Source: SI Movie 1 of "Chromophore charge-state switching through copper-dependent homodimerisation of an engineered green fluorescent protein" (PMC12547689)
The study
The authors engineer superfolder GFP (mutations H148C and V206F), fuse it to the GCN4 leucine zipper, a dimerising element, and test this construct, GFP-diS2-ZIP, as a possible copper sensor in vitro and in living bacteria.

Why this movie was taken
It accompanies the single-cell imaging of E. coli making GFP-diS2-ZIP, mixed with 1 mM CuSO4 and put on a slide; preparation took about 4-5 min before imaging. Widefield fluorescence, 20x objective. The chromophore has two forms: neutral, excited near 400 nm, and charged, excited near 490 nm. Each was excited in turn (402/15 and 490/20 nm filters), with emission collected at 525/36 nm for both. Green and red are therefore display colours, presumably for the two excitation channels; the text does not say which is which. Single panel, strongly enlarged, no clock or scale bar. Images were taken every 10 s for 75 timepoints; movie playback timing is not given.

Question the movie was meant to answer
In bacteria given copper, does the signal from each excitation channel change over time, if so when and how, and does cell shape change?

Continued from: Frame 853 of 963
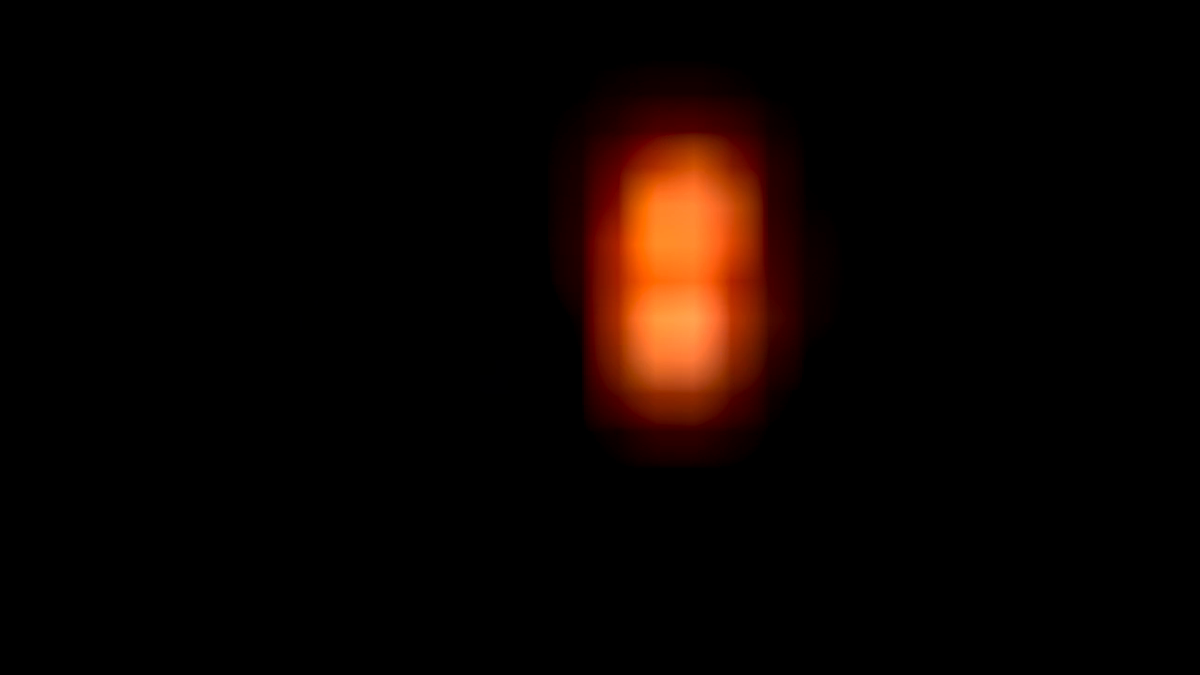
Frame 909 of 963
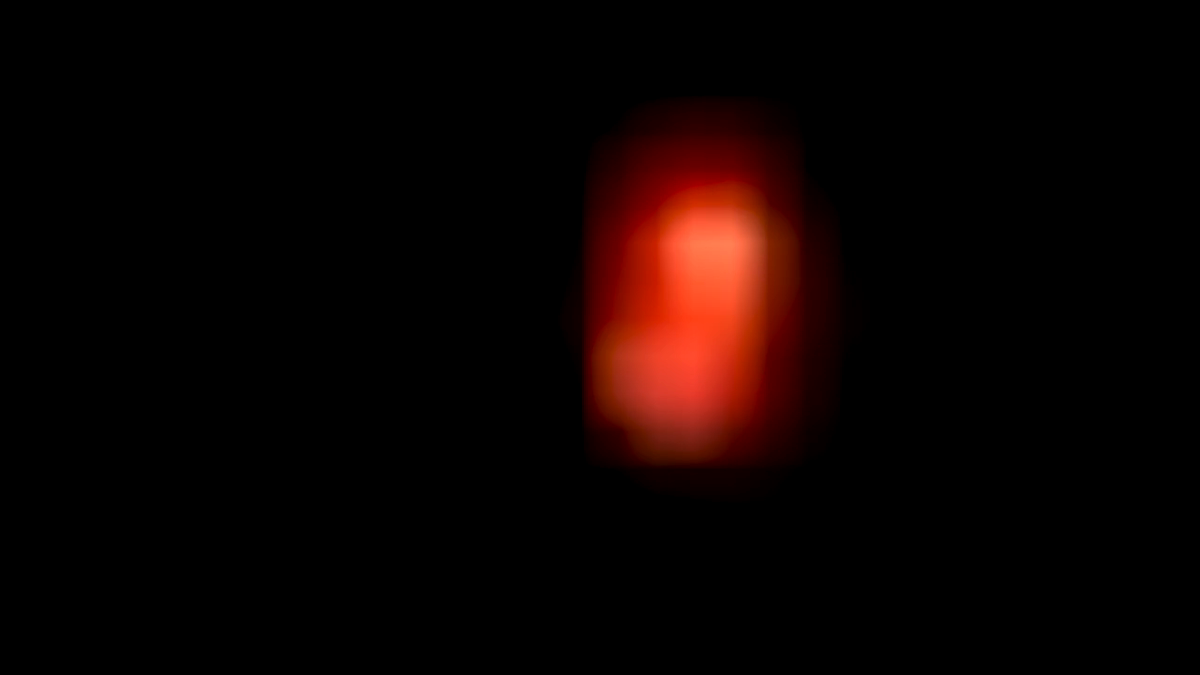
The cell's neutral-form signal drains further, from about the eighth to just past the tenth minute of imaging. The 402 nm signal rebounds briefly in one lobe, then falls along the whole body, and its summed light ends about a third lower. The 490 nm signal stays strong apart from slight dimming in the lower lobe.

Excited neutral GFP normally sheds its proton and then emits from nearly the same state as the charged form, so a quencher should hit both signals. Selective loss therefore points to fewer neutral chromophores at rest, as conversion predicts. However, the separate 490 nm clip showed only a small further gain at this stage, less than a tenth. Copper binding might also block that proton transfer, leaving some neutral chromophores dark, or bleaching could offset late conversion.

The offset lobes merge and reappear as the body tilts, so one cell versus two stays unresolved. Similar length and retained charged signal argue against reshaping, lysis or wholesale unfolding of the reporter.

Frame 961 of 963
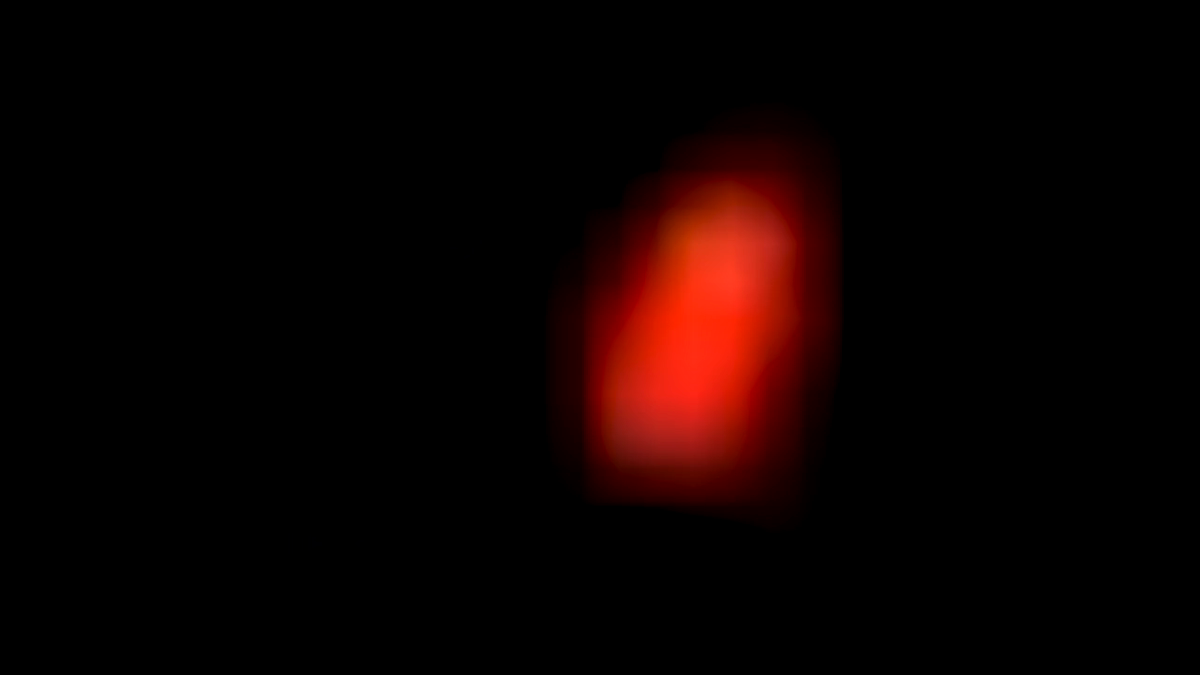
The cell's chromophore balance approaches its end state, with the charged form dominant and only about a fifth to a quarter of the peak neutral signal left in the last two minutes of imaging. The 402 nm signal flickers, with one short rebound in a single lobe, but still drifts down and is lowest in the final exposure. In absolute terms the loss is slowing, which would fit most accessible reporter pairs having reacted, though any process that removes a fixed fraction per minute would slow in the same way. It has not clearly stopped. The remainder may be unreacted or unpaired protein or a residual proton equilibrium.

The charged signal persists in both ends, so this is not general loss of reporter. Across the movie, the charged form gains from the first minutes and levels off, while the neutral form falls steadily from about 2-3 minutes onward. This supports conversion, probably by copper at the paired cysteines. Copper binding versus disulfide formation remains unresolved, and only a copper-free control could exclude photoconversion or a pH rise.

The body tilts, with its waist coming and going, but shows no lasting change in length and no sign of lysis.

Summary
GFP-diS2-ZIP pairs two barrels through a leucine zipper, bringing engineered cysteines close together. Copper acting there probably moves chromophores from the neutral to the charged form, but copper must first get past export and thiol buffering. The movie shows one 12.5 min series three times: 402 nm, 490 nm, then combined. The cell's small movements recur at matching times in all three, which confirms this and the channel assignment. Times exclude 4-5 min of copper exposure during preparation.

In the first minute both signals rise, probably as the cell settles into focus. From then on they part. The charged signal climbs steadily, reaches half its final level by about 3 min, slows after about 5 min and levels off by about 9 min. The neutral signal peaks at about 1-2 min, falls smoothly with a half-time near 5 min, and ends at about a fifth of its peak. The overlay has a different brightness scale from the single clips; it shows that some charged form was present from the start, which the 490 nm clip hid in black. The cell rocks and drifts by about half its length but keeps its signal.

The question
The movie answers this partly. Both signals change, in opposite directions after the first minute: 490 nm emission rises (frames 345-559), and 402 nm emission falls (frames 63-319, and frames 700-961 of the overlay). There is no sudden switch: the late jump in 490 nm core brightness, just before frame 439, is mostly the cell lying flatter or sharper. This supports conversion over simple reporter loss. Absolute amounts are uncertain because of black level, saturation and focus. The paper's other movie shows another glowing rod with the same pattern, faster; its treatment is not stated here, so it is not a control. With no copper-free cell, the movie cannot show that copper is the cause. I see no lasting change in shape: the 402 nm outline keeps its length to within about 5% on average. The 490 nm outline looks about 15% longer late on, but 402 nm light from the same body does not, so brightness and focus explain that better. The body spans only a few camera pixels, so modest reshaping could be missed.

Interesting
1. The charged signal gains before most of the neutral signal is lost, and levels off while the neutral signal still halves. This could mean an intermediate state, partial quenching, bleaching, or late neutral chromophores that no longer emit. Confidence is low to moderate, since black level and focus exaggerate the early charged gain. In a superfolder GFP changed at residue 148, chemical conversion removed about 95% of emission at 400 nm excitation while raising that at 485 nm about 3.5-fold (PMC5355941), so the two need not trade one for one. Unsaturated intensities from many cells, with in vitro excitation spectra over time, would test it.

2. The response is gradual over minutes, far slower than diffusion across the cell, and no delay is visible after the first minute. Copper entry, thiol buffering or the reaction itself may set the pace; so may the dose of 402 nm light. In *E. coli*, copper(II) is thought to be reduced to copper(I) mainly in the cytoplasm (PMC12589874), which might favour binding over oxidation to a disulfide, but this is a guess. Compare *copA* or *gshA* mutants, copper doses and exposure intervals, with copper-free cells under the same light and a pH probe. Adding a reductant or a chelator afterwards might separate disulfide formation from copper binding.

3. A waist comes and goes, with two lobes changing nearly together. They may be touching sister cells or a late division with similar copper handling. Confidence is low, because tilt can mimic this. A membrane dye, a high-magnification objective and photobleaching of one lobe would show whether they share cytoplasm.

